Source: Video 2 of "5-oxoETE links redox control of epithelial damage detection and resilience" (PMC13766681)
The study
The authors ask how tissue damage, oxidative stress and the lipid 5-oxoETE are connected. They use zebrafish mutants for dhrs7, which encodes a dehydrogenase-reductase, or for hcar1-4, which encodes the zebrafish 5-oxoETE receptor, and film cells in live wounded larvae.

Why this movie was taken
It belongs to the tail fin wounding assay. Anaesthetised larvae, 2.5 to 3 days old, have the fin tip cut off in isotonic medium and are embedded in agarose. The wound response is triggered by switching to hypotonic medium, about 5 min into imaging in the general protocol. Red marks neutrophils (lyz:pm2-mKate2); grey is transmitted light. Spinning disc microscope, 10x objective. Two larvae are shown side by side, probably a wild-type sibling (left) and a mutant (right, probably hcar1-4, possibly dhrs7); the panels carry no genotype labels. The clock runs from 00:00 to 00:42, read as hours:minutes, one frame per minute. Whether the medium switch falls within the movie is not stated. Scale bar length not given.

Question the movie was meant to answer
How do neutrophils behave after tail fin wounding, and does this differ between the two genotypes?

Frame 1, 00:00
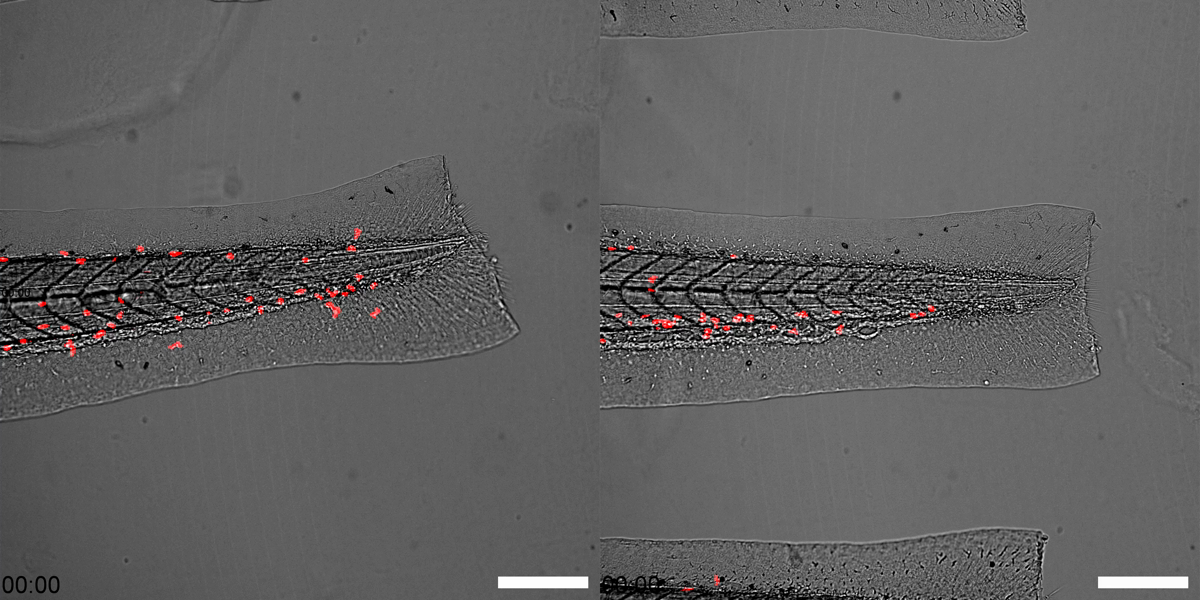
The wounded tail fin is a detector that turns broken epithelium into neutrophil recruitment. In each larva, a thin fin fold of two epithelial sheets surrounds the muscle segments and notochord, and the straight distal edge is the cut, close to the notochord tip. Neutrophils, marked by lyz:pm2-mKate2, lie mostly along the ventral tail, consistent with the caudal haematopoietic tissue, where larval neutrophils are known to be made and held.

In earlier zebrafish work, hypotonic water entering a wound swells cells and their nuclei. This activates the phospholipase cPLA2, which releases arachidonic acid, and 5-lipoxygenase products made from it, including 5-oxoETE, attract neutrophils. Isotonic medium suppresses this signal, so the switch to hypotonic medium acts as the trigger. Losing the receptor, or possibly dhrs7, would test whether neutrophils need this pathway to reach the cut.

Neither larva has neutrophils at its wound margin yet, so recruitment has not reached the edge. The presumed wild type already has a group in the posterior ventral tail and a few irregular, branched cells in the ventral fin fold, which suggests crawling or patrolling. In the presumed mutant most cells remain further forward, with a few posterior outliers. This unequal starting distance could itself affect arrival, whatever the genotype.

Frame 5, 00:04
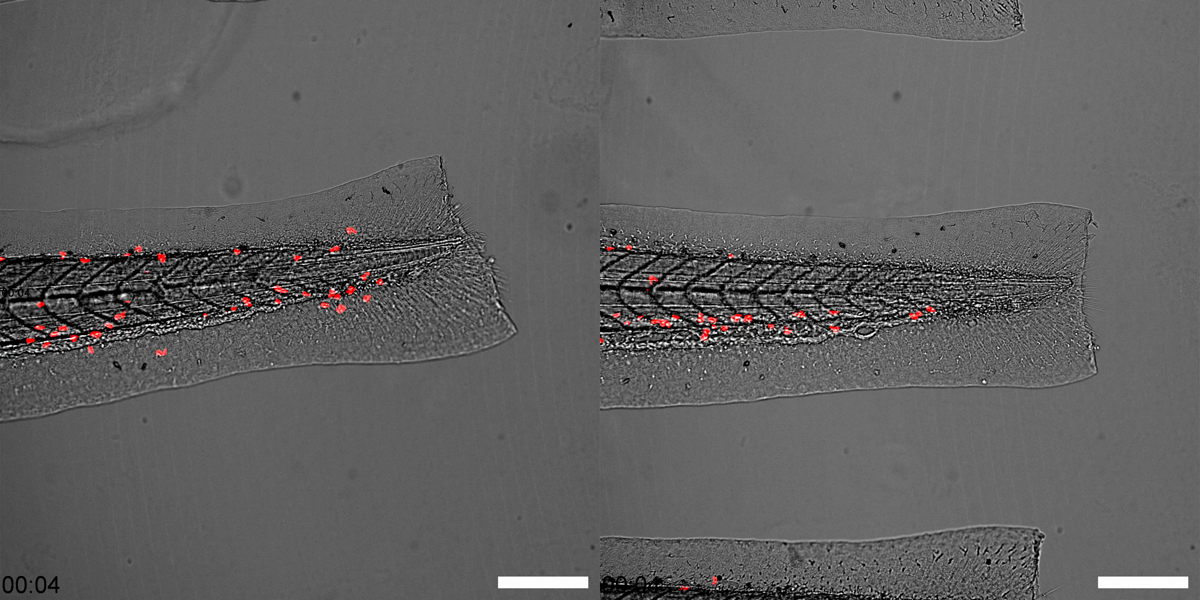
Neutrophils in the presumed wild type are crawling but not yet migrating together toward the wound. The irregular cells in the fin fold become more compact while moving in different directions: one in the ventral fin drifts slightly away from the cut, the most posterior fin cell pulls back toward the trunk, and a cell further forward slides tailward along the ventral border. Such reshaping fits actin-driven amoeboid crawling, with protrusions extended and withdrawn, so motility is already active without a shared direction.

In the presumed mutant, most neutrophils, including the posterior outliers, nearly keep their positions. Because most lie in the ventral tissue rather than the open fin, where they start could explain this quietness as well as genotype.

Both margins remain free of neutrophils, and neither fin edge visibly changes shape. Probably the attractant has not reached these cells, either because isotonic medium still suppresses it or because too little time has passed; the frames cannot separate these.

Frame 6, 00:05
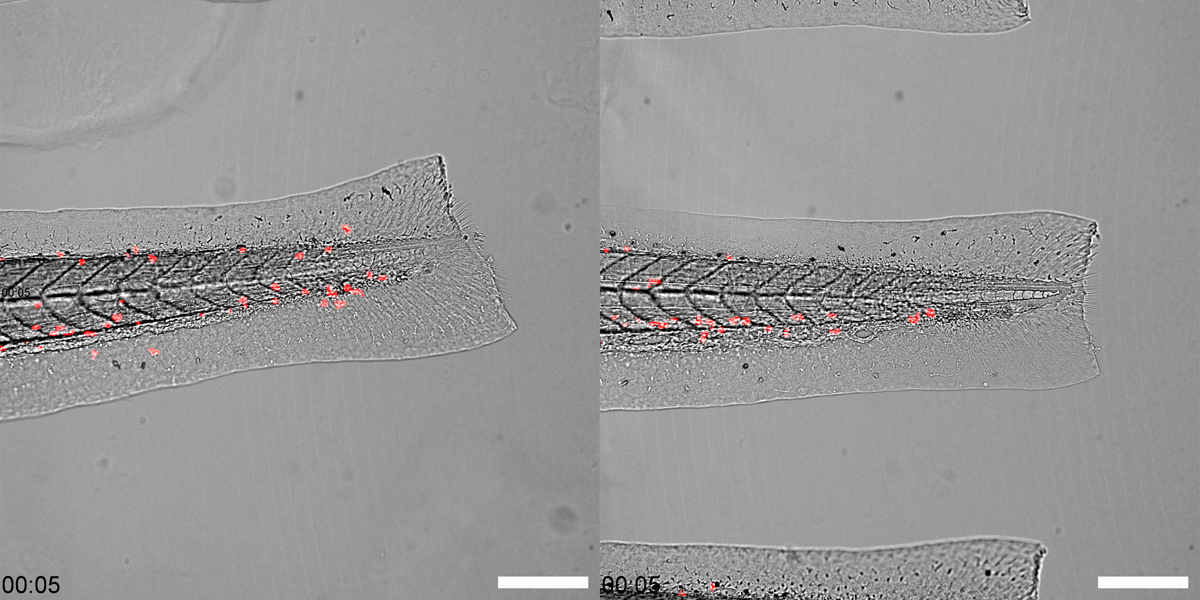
The abrupt change in transmitted light and focus in both larvae is probably the switch to hypotonic medium, since it falls at about the 5 min given in the general protocol, although the movie does not label it. If so, this is when the wound signal is released: water would begin entering the exposed epithelium, with cell and nuclear swelling then activating cPLA2. Neither swelling nor lipid is visible here, and the sharper-looking cut edges and notochord tip could come from refocusing alone.

The neutrophils have not yet answered. In the presumed wild type, the ventral fin cell continues slightly away from the cut, one dorsal cell also moves forward, and another dorsal cell moves tailward, so crawling still lacks a common direction. The posterior ventral group stays in place, as do the mutant's posterior outliers, and both margins remain empty. This frame is therefore best treated as a probable time zero, before any difference in recruitment between the larvae can be judged.

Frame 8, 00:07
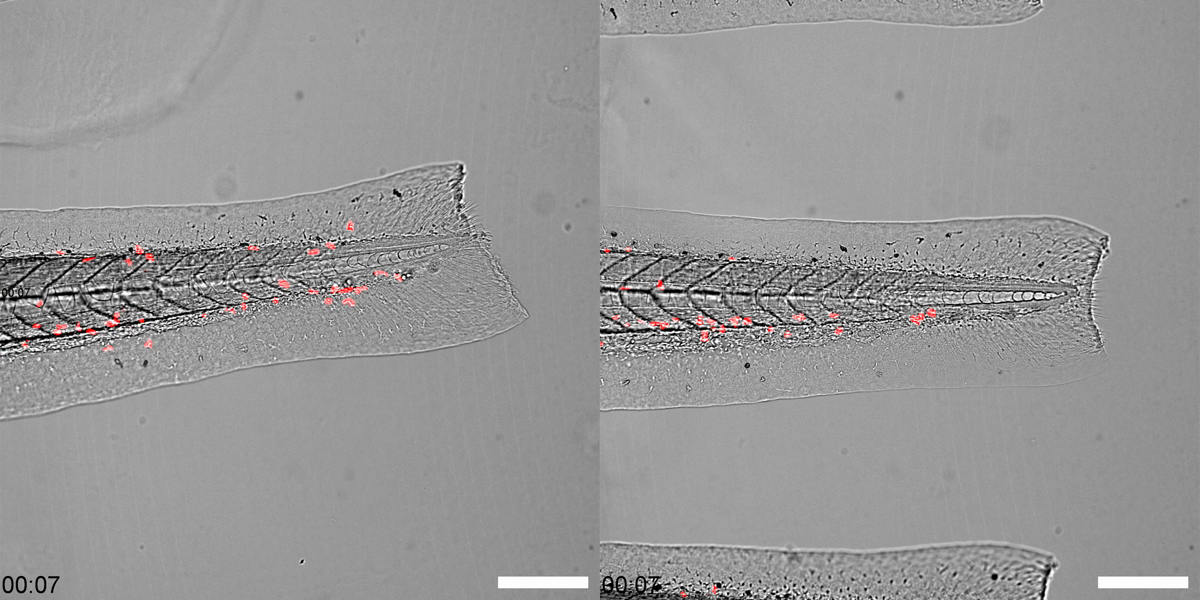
The wounded fins now respond to the probable hypotonic switch before most neutrophils clearly do. In both larvae the distal tail extends while the trunk stays nearly fixed, and the cut margin shortens and curves inward, more strongly in the presumed mutant. This fits water uptake together with wound-edge contraction; in earlier zebrafish work, the superficial epidermis contracts as a purse string while basal cells migrate toward the wound (PMC7721437). Tilting or straightening of the fin could contribute, since the mutant's ventral edge also fades from focus.

In the presumed wild type, a dorsal neutrophil crawls tailward past nearly stationary neighbours. The foremost ventral cell moves about twice as far as the receding wound edge near the axis, so it truly gains on the cut, while the cell behind it moves only slightly farther than that edge. Two ventral fin cells converge from opposite directions, so shared guidance is not established. The mutant's outliers mostly ride with the tissue, but farther forward one neutrophil crawls headward along the axis, so not all of its cells are immobile. Both margins remain free of neutrophils.

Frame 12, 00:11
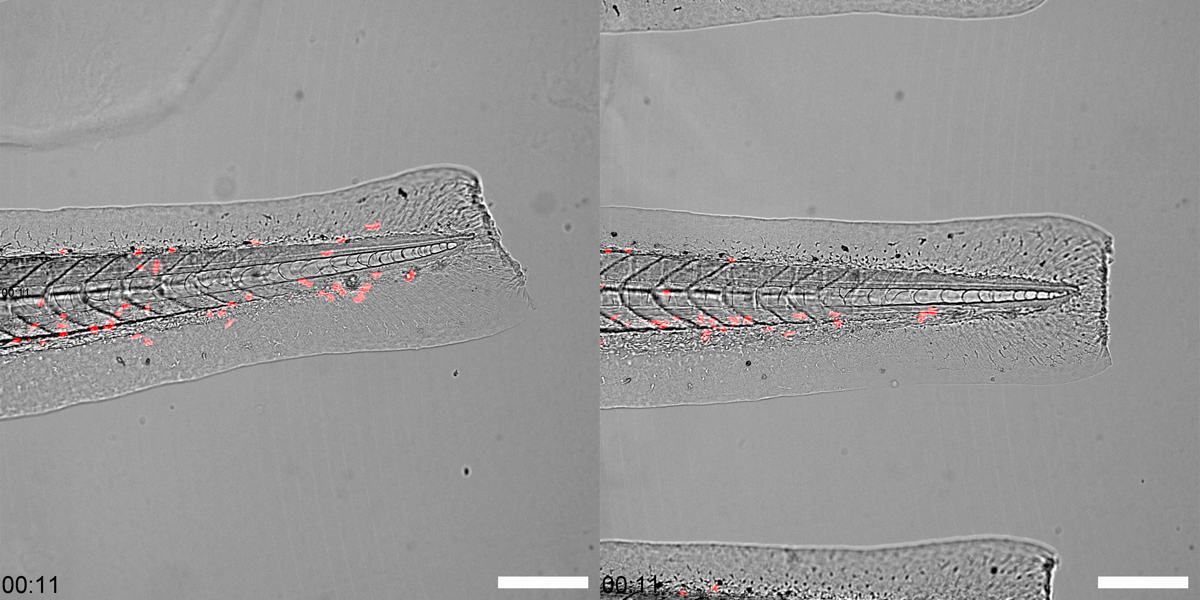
The wound epithelium now advances as well as compacts, about 6 min after the probable hypotonic switch. Fine bristles had projected past both cuts since the start, probably actinotrichia, the collagen spicules of the larval fin (PMC5790375), left bare where epidermis had drawn back. They are no longer visible beyond either edge, and the margins have thickened and darkened, with radial folds meeting them. In the presumed mutant the inward curve straightens because its middle moves tailward away from a nearly fixed notochord tip, as if epithelium spread over the bristles. Refocusing could hide some bristles, but not that advance.

The presumed wild type's neutrophils are starting to turn from undirected crawling toward recruitment. The leading dorsal cell, a cell over the axial muscle and the posterior ventral leader all move tailward, the first two clearly outpacing nearby tissue. Another leaves the ventral tissue for the fin fold. Others reshape or move sideways, and farther forward one ventral fin cell crawls to a nearly stationary neighbour. A spreading wound lipid cue could explain this bias, but random crawling still could too.

In the presumed mutant, the posterior outliers and most ventral cells barely move. Two axial neutrophils do crawl, one headward out of view and one ventrally and tailward, so its cells can move. No neutrophil has reached either margin.

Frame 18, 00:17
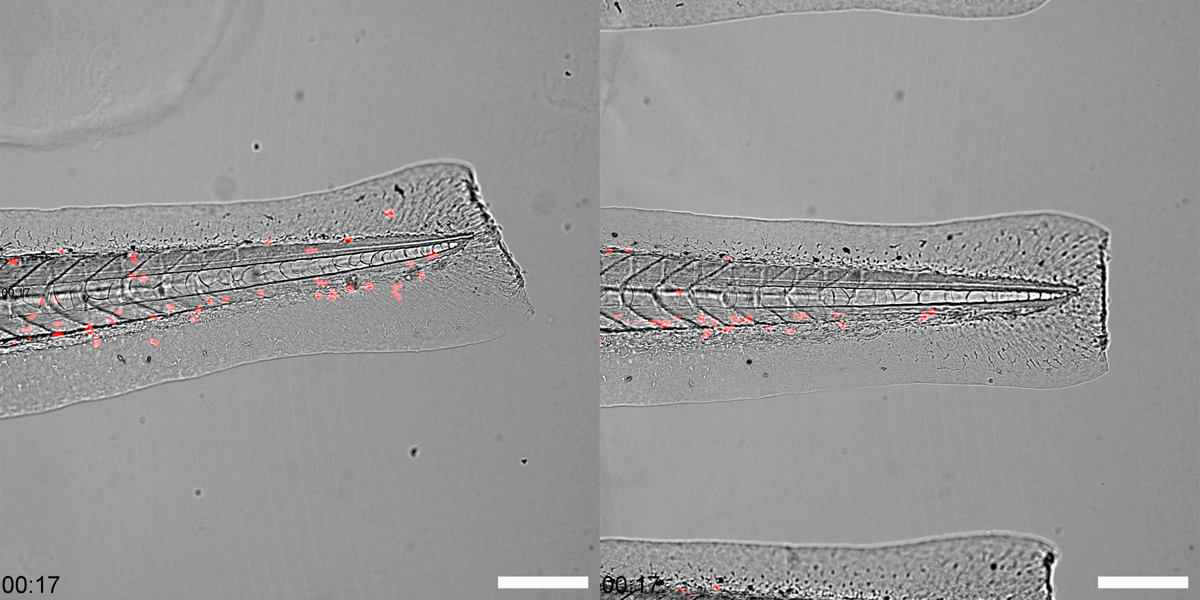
Recruitment in the presumed wild type has strengthened close to the cut, but guidance does not yet extend along the tail. Of the most posterior ventral neutrophils, one crawls along the notochord toward its tip with another close behind, and a third leaves the ventral cluster for the fin fold, so the cluster is stretching tailward. The dorsal leader moves tailward and outward until about 00:14, then nearly stalls.

Farther forward, a ventral fin cell crawls steadily headward throughout, while another leaves the ventral tissue for the fin. The cell over the axial muscle, earlier counted among those biased toward the wound, turns back after about 00:15, so its heading was not sustained. This would fit an attractant that is still graded mainly near the wound, though these cells may simply differ in responsiveness.

The presumed mutant's outliers make no net progress. One axial neutrophil farther forward crawls about a cell length tailward and then stops; nearly all others hold position. Its motility, not only its direction, therefore looks low but not abolished, and the outliers' deeper starting position remains a confounder. Neither margin has neutrophils, and both cuts change little, suggesting that the rapid tissue movement has largely subsided.

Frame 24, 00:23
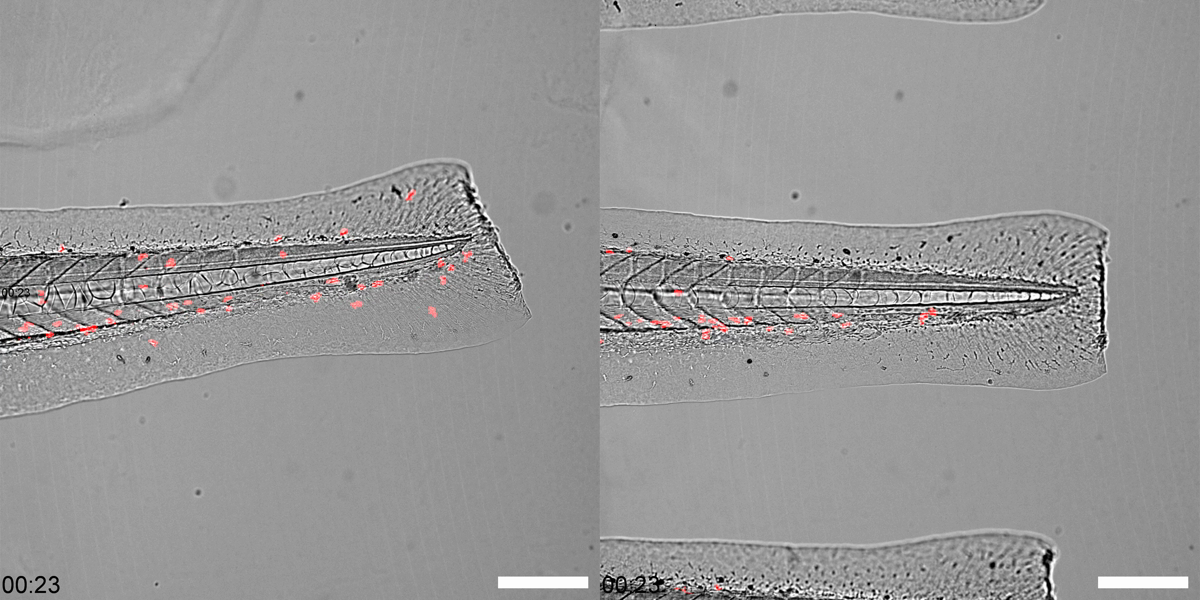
Recruitment in the presumed wild type is now clearly directional near the wound, about 18 min after the probable hypotonic switch. Four neutrophils advance along the ventral side of the notochord tip; the foremost passes it and comes within a few cell lengths of the cut, while a fifth crosses the open ventral fin. The dorsal leader elongates and resumes its tailward, outward crawl, so its earlier stall was only a pause. These cells fan out toward different parts of the cut, which fits attractant released along the whole edge rather than from one point.

Guidance weakens farther forward. Another neutrophil leaves the ventral cluster for the fin and one over the trunk muscle moves tailward, but the axial-muscle cell continues headward before slowing, and the forward ventral fin cell stays put. A signal of limited range probably explains this better than uniformly increased motility.

The presumed mutant's posterior outliers change shape without net progress, so they retain some shape activity. Neither margin has been reached, and both cuts remain stable.

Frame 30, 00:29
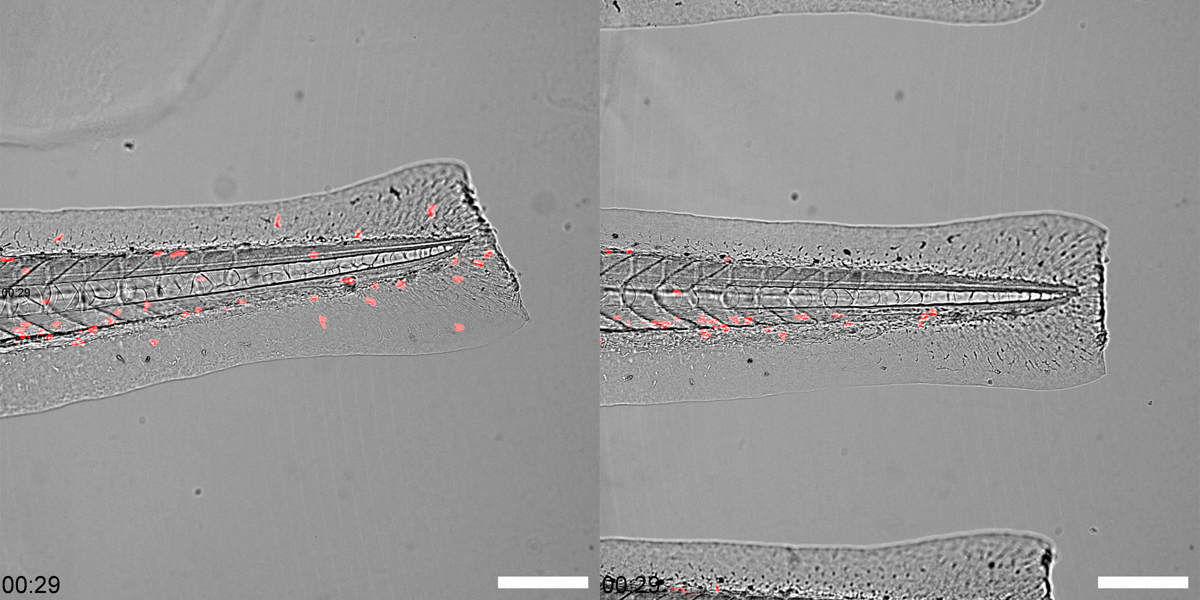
The presumed wild type's recruitment now reaches the wound: about 24 min after the probable hypotonic switch, its foremost neutrophil lies against the inner face of the cut near the notochord tip. A second follows just behind, and others gather beside the tip. They remain separate, giving no sign yet of swarming, in which arrived neutrophils attract more in other work.

The dorsal leader also nears the cut but bends toward the axis, weakening the earlier fan-out pattern. The ventral fin cell continues tailward and outward. Farther forward, one neutrophil crosses the trunk steadily tailward, so guidance may extend farther than I suggested. However, two cells leave the trunk border mainly outward, one into each fin fold, and the forward ventral fin cell makes no net progress, so responsiveness still varies.

The presumed mutant's outliers barely move and its margin stays empty. Impaired attractant sensing could explain this, but their initial position and low motility remain alternatives. Both cuts are stable, so tissue movement cannot account for the wild-type arrival.

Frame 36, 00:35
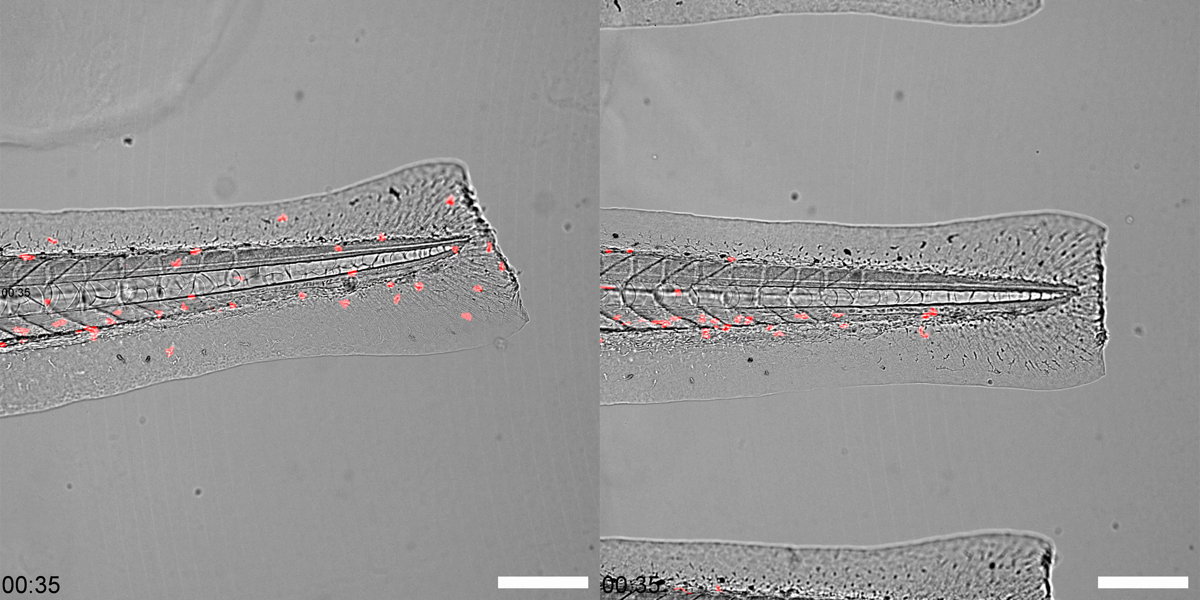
Recruitment in the presumed wild type is broadening into a steady stream about 30 min after the probable hypotonic switch. Neutrophils near the notochord tip spread along the inner ventral side of the cut, some at the margin and others just behind. They stay separate rather than clustering, which argues against swarming so far. The dorsal leader abandons its brief bend toward the axis, crawls outward and tailward, then becomes compact and slows just short of the cut, so the fan-out pattern holds after all.

Guidance also extends farther forward: cells along the dorsal border and ventral cluster advance tailward, and the ventral fin cell that had left the trunk curves back toward the axis and wound. Even the forward ventral fin cell, long stationary, stretches outward and then crawls tailward by more than a cell length. A spreading or relayed attractant could explain this, but delayed responses could too. One dorsal fin cell hardly moves, so recruitment is still uneven.

In the presumed mutant, one posterior outlier separates ventrally, but none makes clear progress toward the empty margin. That cell can therefore crawl, making general immobility a less complete explanation; starting position remains a confounder.

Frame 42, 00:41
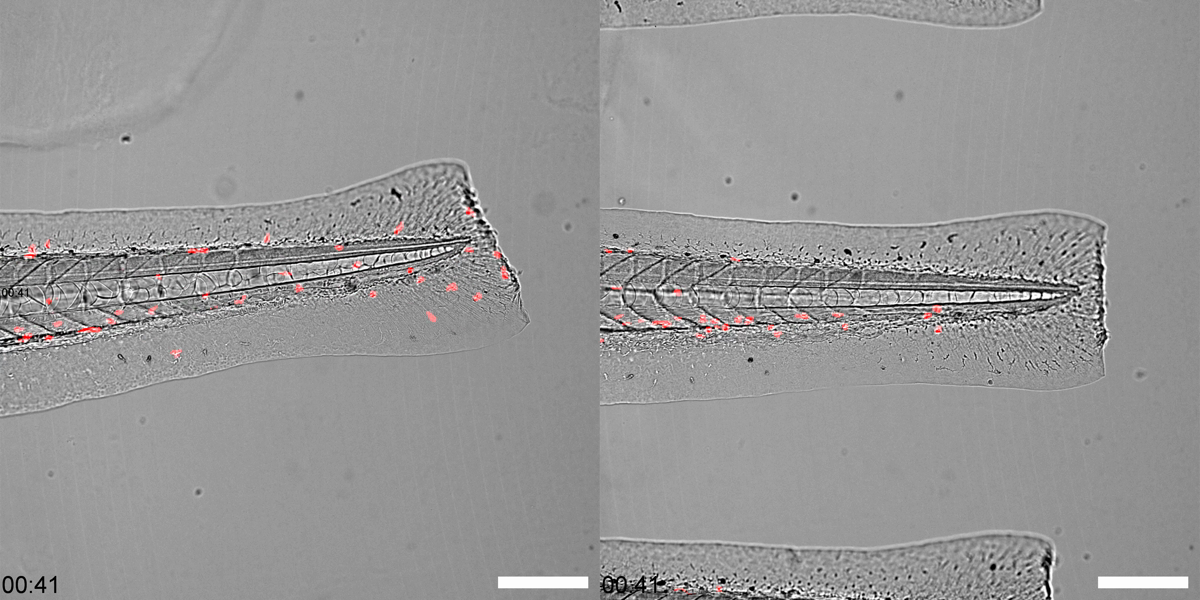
About 36 min after the probable hypotonic switch, the presumed wild type's neutrophils are collecting on both sides of the notochord tip, along the middle of the cut, while its outer corners stay free. The dorsal leader resumes crawling and reaches the margin by about 00:40, so its slowdown was another pause. A cell that trailed behind the ventral edge joins those already there, and the ventral fin cell curves toward the axis and wound. Arrivals remain few and only neighbours touch, so swarming is still not evident.

The supply continues. Two ventral cells advance tailward, one of them through the ventral fin, and a dorsal-border cell elongates into its fin late in the interval. The forward ventral fin cell adds a little tailward progress until about 00:38, then stops and slips slightly back. The previously slow dorsal fin cell moves toward the trunk and slightly headward, so guidance is still incomplete.

In the presumed mutant, the outlier that had separated ventrally crawls about a cell length tailward, while the others stay near their places and the margin stays empty. Some wild-type neutrophils that began about as far from their cut as these outliers have crossed most of that distance, so starting position alone does not explain the contrast. It fits impaired wound sensing, but one larva per panel and unlabelled genotypes prevent a firm attribution.

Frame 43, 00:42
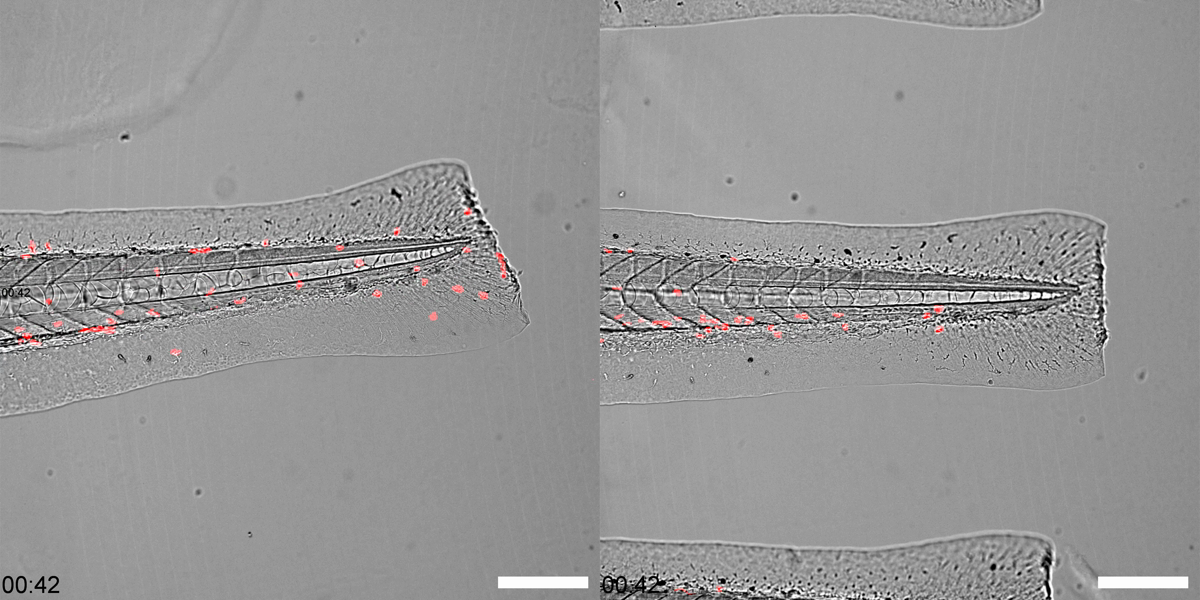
The presumed wild type keeps feeding neutrophils to its wound as the movie ends, about 37 min after the probable hypotonic switch. Several cells behind the ventral side of the cut each move a short step tailward, while those at the edge lie closer together. This tightening could be early clustering, but one minute of ordinary crawling explains it equally well. The outer ventral fin cell rounds up and nearly stalls.

Farther forward, the dorsal-border cell that had stretched into the fin shortens toward the trunk, so that extension was a trial protrusion rather than a committed exit. The previously slow dorsal fin cell also retreats and compacts, and the forward ventral fin cell makes no further advance. Guidance therefore remains incomplete, with some cells perhaps poorly or only intermittently responsive.

The presumed mutant's outliers hold position and no neutrophil has reached its wound margin. Delayed recruitment after the movie ends remains possible, so the contrast is consistent with impaired 5-oxoETE sensing but does not establish it.

